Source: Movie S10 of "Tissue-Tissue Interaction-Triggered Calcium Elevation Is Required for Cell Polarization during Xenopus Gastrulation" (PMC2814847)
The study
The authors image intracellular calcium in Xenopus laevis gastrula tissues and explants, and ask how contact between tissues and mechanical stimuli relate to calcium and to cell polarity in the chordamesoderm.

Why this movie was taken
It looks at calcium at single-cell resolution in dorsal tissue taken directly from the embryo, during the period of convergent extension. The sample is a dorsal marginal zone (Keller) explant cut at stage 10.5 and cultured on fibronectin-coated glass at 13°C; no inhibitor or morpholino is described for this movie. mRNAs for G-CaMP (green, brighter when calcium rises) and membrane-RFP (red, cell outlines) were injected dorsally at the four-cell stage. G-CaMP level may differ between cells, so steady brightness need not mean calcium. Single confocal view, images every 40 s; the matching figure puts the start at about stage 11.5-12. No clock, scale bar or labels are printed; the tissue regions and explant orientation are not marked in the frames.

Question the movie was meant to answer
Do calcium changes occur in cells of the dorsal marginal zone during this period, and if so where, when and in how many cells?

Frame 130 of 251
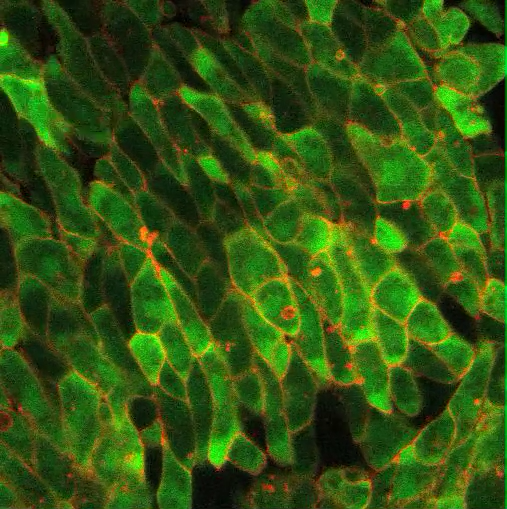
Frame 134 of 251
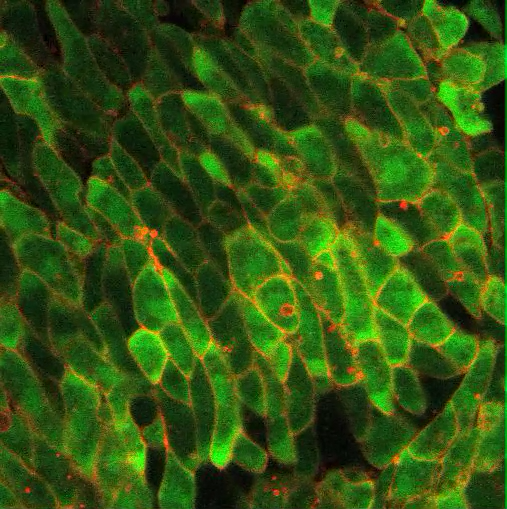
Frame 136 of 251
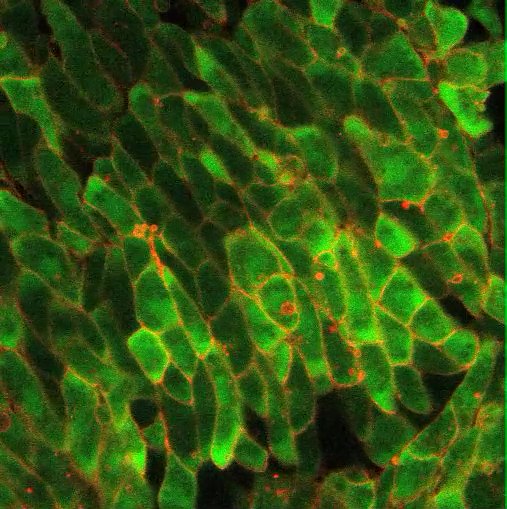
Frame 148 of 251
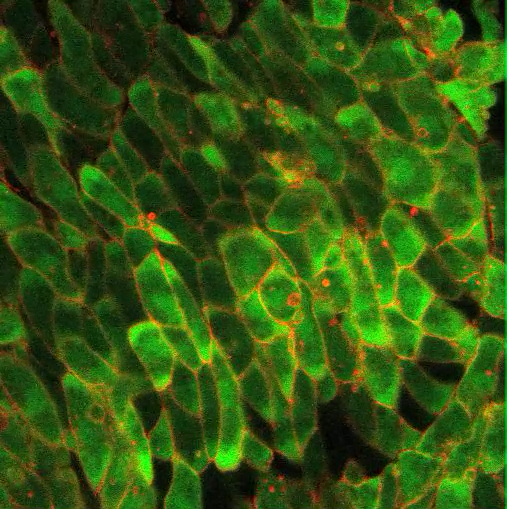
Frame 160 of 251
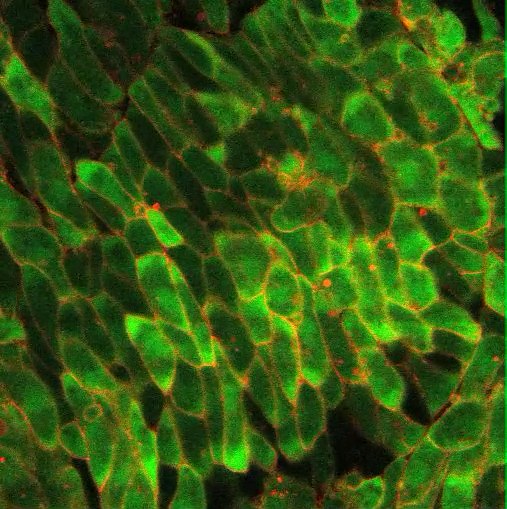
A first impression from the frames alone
Group flashes in one territory come at progressively shorter intervals. The notes call the large events irregular. Sorting them by territory suggests more order. Upper-left events peak at frames 135, 198, 224, 239 and 251, so at 40 s per image the gaps are about 42, 17, 10 and 8 min, each shorter than the last. The mainly left and lower-left events (168 and 205-206) seem to belong to a partly separate series. Acceleration could mean rising excitability, growing coupling, building tissue stress or damage, or phototoxicity from repeated imaging. Four gaps chosen after the fact are weak evidence (a one-in-24 ordering by chance). The 205-206 event overlaps some of these cells, and brief events may have been missed.

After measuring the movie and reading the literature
Late calcium waves recur; steady speed-up not shown
In one frog gastrula explant, groups of cells near the forming notochord edge begin flashing calcium together about 85-90 minutes into the film and do so repeatedly, but the impression of ever shorter intervals depends on leaving out flashes that involve some of the same cells.

Tissue near the forming notochord edge flashes calcium in groups late in this movie. The first reader proposed that one territory flashes at ever shorter intervals. The claim needs repeat Keller explants, faster sampling and varied light dose; none is available. This is one explant, and cause is untested.

All five listed flashes are real. At frames 135, 198, 224, 239 and 251 green rises in 32, 30, 40, 35 and 13 segmented regions, with little change in membrane signal. The gaps, 42, 17, 10 and 8 min, are correct for those frames. The separate wave at 168 involves 0 of 45 territory regions.

The order depends on exclusions. Frame 206 was set aside, yet it lights 25 of 45 territory regions, exactly as many as frame 198, which was counted. Of 31 regions in three or more listed flashes, 20 also flash at 206. Adding it makes the gaps 63, 8, 18, 15 and 12 frames. Frame 130 is another upper-left flash and includes the edge cell, whose full series is 5, 63, 26, 15, 12. No region shows the exact listed series alone, at any of four thresholds.

Some measurements go the other way. Shortening trains are 2 of 27 repeat responders at a low threshold but 8 of 14 at the highest. The edge cell shortens after 135, and from 206 the whole series runs 18, 15, 12. A fixed random series would shorten about 4% of the time. Tracking is weak back to 135 (r=0.23), so the first gap is uncertain per cell.

Lateness is the firm part: a constant rate over the film is unlikely (p 0.001-0.007). Given onset, no version has a significant trend (p 0.09-0.31), and free choice of five from seven random times shortens 31% of the time. The quiet upper-left stretch 135-193 is unusual post hoc (p=0.03), which suits a step in rate as well as acceleration. Signals of 10-20 s can be missed at 40 s, and the last flash is the last frame.

In other preparations strict shortening is rare (S1 1/19, S9 3/31 patches), though S1 does become denser. Large waves stop in S2.

The paper already reports large late waves and maps them here; Figures 5, 7, S1 and S2 give no intervals. PMC5799360 reports falling frequency in neighbouring mesoderm. I conclude, at about 0.65, that this is the reported late activity recurring irregularly; real acceleration (about 0.15) or a step in rate (about 0.13) remains possible.

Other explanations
1. True progressive acceleration. For: 8/14 strong responders, edge cell after 135, 18-15-12 from 206. Against: 0 of 45 regions show the exact series; 206 joins 20/31; early short gaps 130-135 and 198-206; no significant trend after onset. About 0.15.
2. Step from rare to frequent waves near frame 193, with no further shortening. For: 0 upper-left flashes detected in 136-192 against 7 in 193-251; largest-gap p=0.03. Against: post hoc, one explant, 168 occurs nearby, missed flashes possible. About 0.13.
3. Phototoxicity or damage as main cause. For: follows cumulative exposure. Against: large waves stay on the left of a field scanned alike (outside it only small flashes at 43, 58, 89, 181, 238); large waves stop after frame 90 of 142 in S2. Dose test cannot be run, so not excluded. About 0.05.
4. Artefact (focus, gain, codec). Bumps every 24 frames look like codec keyframes; 193 falls on one. The five listed flashes do not and are cell-bounded and green-only. About 0.02.
5. Mechanical stress at the boundary (authors' idea) could underlie the waves under any of 1-2; untested here.

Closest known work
Nearest opened: PMC2814847 (source): same film; late large waves near the boundary are reported; left over is only their interval structure. PMC5799360 (opened in passages): transients in Xenopus leading-edge mesoderm and Keller explants, mostly single-cell, frequency FALLING as mantle closure proceeds; differs in cells and direction. Not opened: Wallingford et al. 2001, cited by both for waves in convergent extension (lead only; it may contain rate data); PMC5317010, PMC8601605, PMC12153901 (search abstracts): group calcium waves in other tissues. Seven searches of ten found no paper claiming shortening wave intervals in gastrula mesoderm; the search covers only open papers.

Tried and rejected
Low-threshold detection was flooded by drifting bright cells, worst in frames 1-3; replaced by patches over 900 px and tracked regions. My first version's 21% pixel count was threshold-dependent; the sweep in a check gives 7-57% of regions, so that argument is weakened and the probability lowered. My first wording that the rest of the field stays quiet was too broad: small flashes occur outside the left side. Watershed regions approximate cells and may split or merge them. Optical flow begins at frame 127; earlier history of the edge cell judged only by eye. The edge cell was hand-placed; its drifting baseline after 220 may be placement. Clipped pixels (931-9,120 in the large events) limit amplitude, not timing. Fixed grids in other movies ignore movement; frame 158 of S1 (109 of 132 patches) is probably not a local flash.

